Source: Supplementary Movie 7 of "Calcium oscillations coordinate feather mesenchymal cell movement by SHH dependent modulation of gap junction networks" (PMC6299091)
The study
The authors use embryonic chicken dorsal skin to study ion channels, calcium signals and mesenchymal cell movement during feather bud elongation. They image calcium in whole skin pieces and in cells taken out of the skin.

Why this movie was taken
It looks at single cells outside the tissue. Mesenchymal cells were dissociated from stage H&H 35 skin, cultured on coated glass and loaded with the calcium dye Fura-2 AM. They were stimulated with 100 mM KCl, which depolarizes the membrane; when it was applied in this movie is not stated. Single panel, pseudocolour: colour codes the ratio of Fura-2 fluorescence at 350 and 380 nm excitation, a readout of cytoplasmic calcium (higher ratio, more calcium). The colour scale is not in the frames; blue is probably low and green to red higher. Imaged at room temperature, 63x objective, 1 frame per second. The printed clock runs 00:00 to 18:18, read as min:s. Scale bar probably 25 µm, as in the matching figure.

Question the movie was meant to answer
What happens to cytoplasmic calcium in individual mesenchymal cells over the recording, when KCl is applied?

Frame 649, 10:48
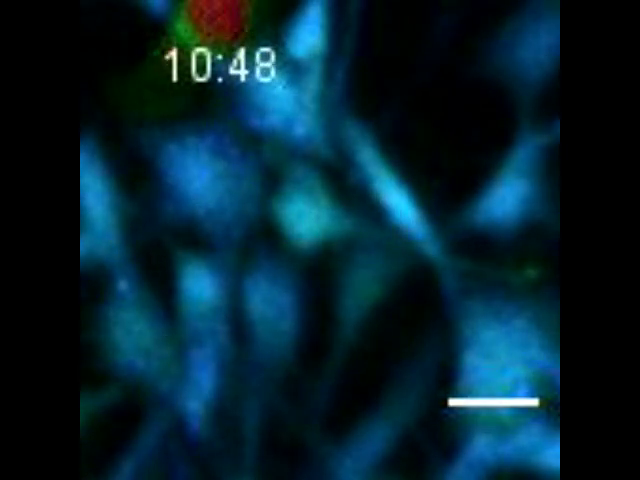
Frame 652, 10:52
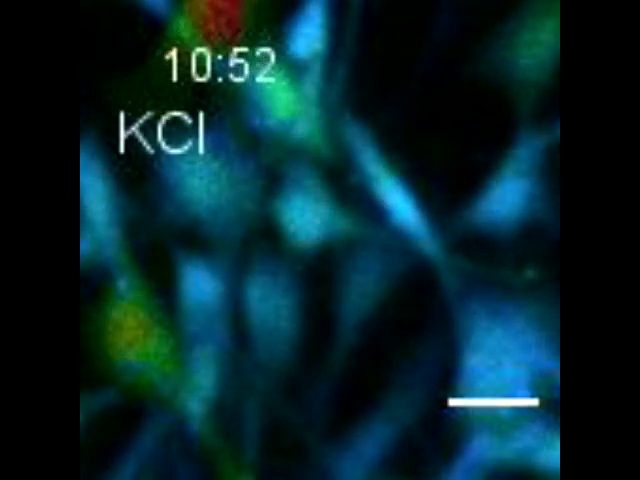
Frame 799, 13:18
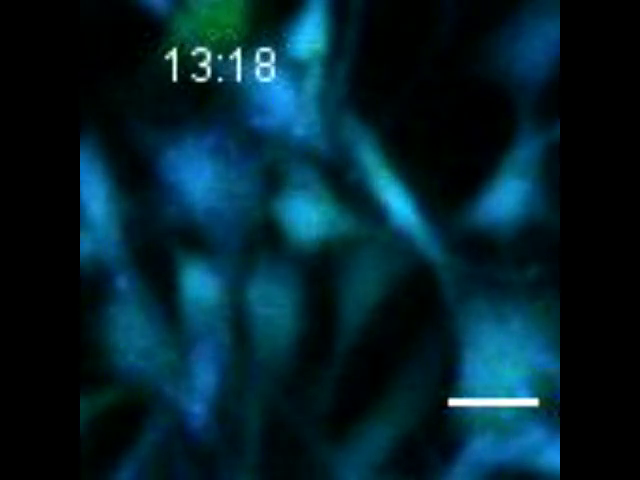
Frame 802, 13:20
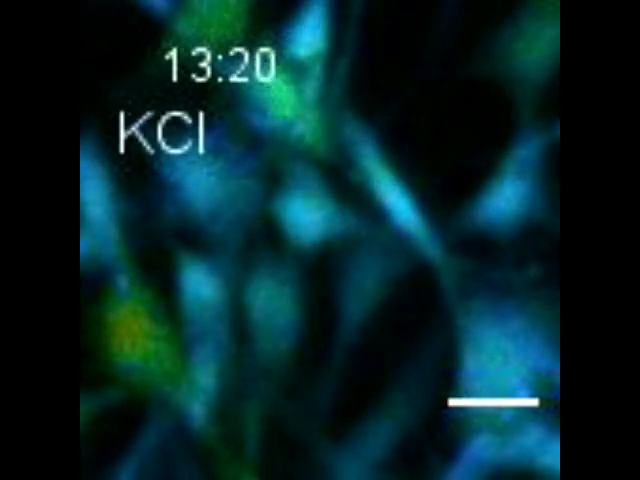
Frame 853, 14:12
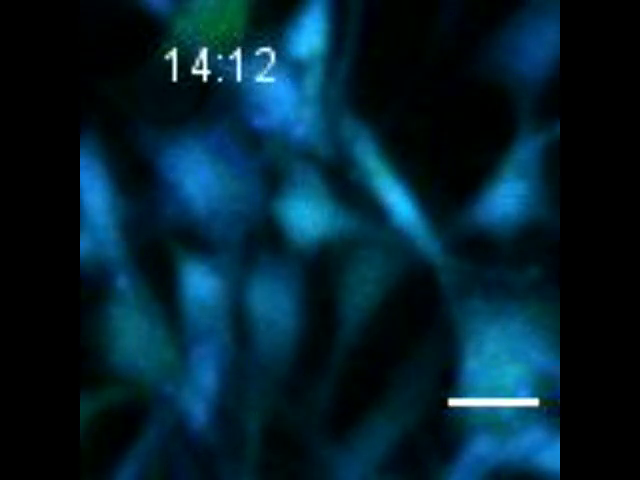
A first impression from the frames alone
The same KCl pulse raises calcium in some mesenchymal cells and lowers it in others, at all four applications. Frames: after each mark the strong responders jump within about 2 s, while the dim cell, the broad cell and the central cell fall below their earlier Fura-2 ratio and then recover. This is plain at 10:58, 13:36 and 16:12 compared with 10:48, 13:18 and 15:48. Opposite signs in one field rule out a uniform baseline shift as the full cause. Established: depolarization reduces the driving force for calcium through leak or store-operated channels and opens voltage-gated ones. Inference: the cells with a fall have a standing calcium influx and few voltage-gated channels, so one voltage signal could sort mesenchymal cells into two calcium states. An average over cells would hide this.

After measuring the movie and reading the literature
One potassium pulse, opposite calcium responses in neighbours
The same brief potassium pulse raises calcium in some chick skin cells and lowers it in their neighbours, four times in a row; the effect is real, but it is the published result of this very movie (Fig. 3a, b).

The cause cannot be settled from this movie: voltage was not imaged, there is no potassium-free switch, and only colours, not raw fluorescence, are available. What can be seen is clear. Using hue as a stand-in for the Fura-2 ratio in 12 cells, 4 rise only, 5 fall only (four of these at all four KCl pulses, one at three), 2 rise and then fall, and 1 (the spindle) shows nothing beyond its own fluctuations. The six cells named by the first reader behave as described at all four pulses, although the central cell falls more slowly than the others. The image does not move, the colour shifts rather than dims, and the map of change agrees between all pulse pairs at 0.95-0.99 once the labels and one independently surging cell are masked.

Both signs also appear in the two other movies of dissociated cells that I opened. In Movie 12, none of the four reliable risers rises when KCl comes with nitrendipine, a blocker of voltage-gated calcium channels; three of the four then fall in both trials and the fourth hardly changes in the first. This supports a standing calcium influx, reduced by depolarization, in at least some rising cells. It does not support the idea that cells sort into two separate states. In Movie 13, lanthanum strongly lowers the ratio in 4 of 8 cells. Later KCl falls are smaller in three of these but persist weakly in all four, after washout and from a low starting level, so that test is suggestive only. CRAC channels are a plausible carrier, not a proven one. Movie 14, in a skin strip, shows an overall rise; I did not resolve single cells there.

All of this is in the source paper. Fig. 3a plots three cells from this field: the lower-left cell as a riser, the right paired cell as biphasic and the dim cell as a faller. The paper reports 24 rises, 7 biphasic responses and 42 falls in 73 cells and proposes the CRAC explanation. It includes slow perfusion against flow artefacts and solutions of matched osmolarity. A reviewer suspected an artefact; the authors replied with simultaneous traces of three falling cells and one rising cell. The legends of Supplementary Figs 7 and 8 extend the point, but I could read only their text.

A slower recovery after the second pulse remains, in several cells of one movie, with the central cell already slow at pulse 1. It is not a finding. The observation is confirmed, the interpretation is partly supported, and nothing is new.

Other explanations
1. Flow, shear or solution-switch effect: about 6%. For: no blank switch in this movie. Against: Fig. 3g and the peer-review trace show opposite responses under slow perfusion; nitrendipine removes the rise.
2. Osmotic effect: about 3%. Against: both solutions 290-300 mOsm.
3. Lower external sodium acting through Na/Ca exchange: about 3% for the falls; it should raise calcium (established knowledge).
4. Focus or background artefact, raised by Reviewer 2: about 4%. Against: ratiometric dye, opposite signs side by side, no drift.
5. Faster calcium removal as cause of the falls: about 7%; not excluded by anything here.
6. Undershoot after a spike: about 2%. Dim and broad fall with no preceding rise, 4/4 pulses.
Separately, within the influx explanation, a non-CRAC leak such as TRP channels is about 25%; La3+ does not separate them.

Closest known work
PMC6299091 (opened; source paper): same movie, same cells, same effect, same explanation. Left as new: nothing except the 'two states' wording, where the paper has three classes.
PMC3932444 (opened): review of STIM1 stimulating CRAC and inhibiting voltage-gated channels; reports that depolarization of STIM1-rich T cells evoked no calcium rise. Same two channel types; in the passages read, no falls with KCl and no feather cells. It offers a possible reason why high-CRAC cells lack a rise, untested here.
PMC9180413 (not opened; abstract listing): states that depolarization reduces the driving force for calcium entry.

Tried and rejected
Background trace: too dark for hue to mean anything. Brightness: rejected, because the colour map changes the largest channel as hue shifts. Very bright cells in Movies 12 and 13 (soma, bright, mid, right spindle-like cell of Movie 13) are flat and probably saturated on display, so they say little about response. My first report said three cells in Movie 13 fall and the falls are nearly gone after La3+: corrected to two clear falls (left green, upper), one biphasic (small right) and one marginal (dimC), with small falls persisting. The low pulse-2 map correlation disappeared after masking. Movie 14 was too coarse, as I measured it, to test cell-level falls. Searches found no closer independent case but cover only open titles and abstracts.

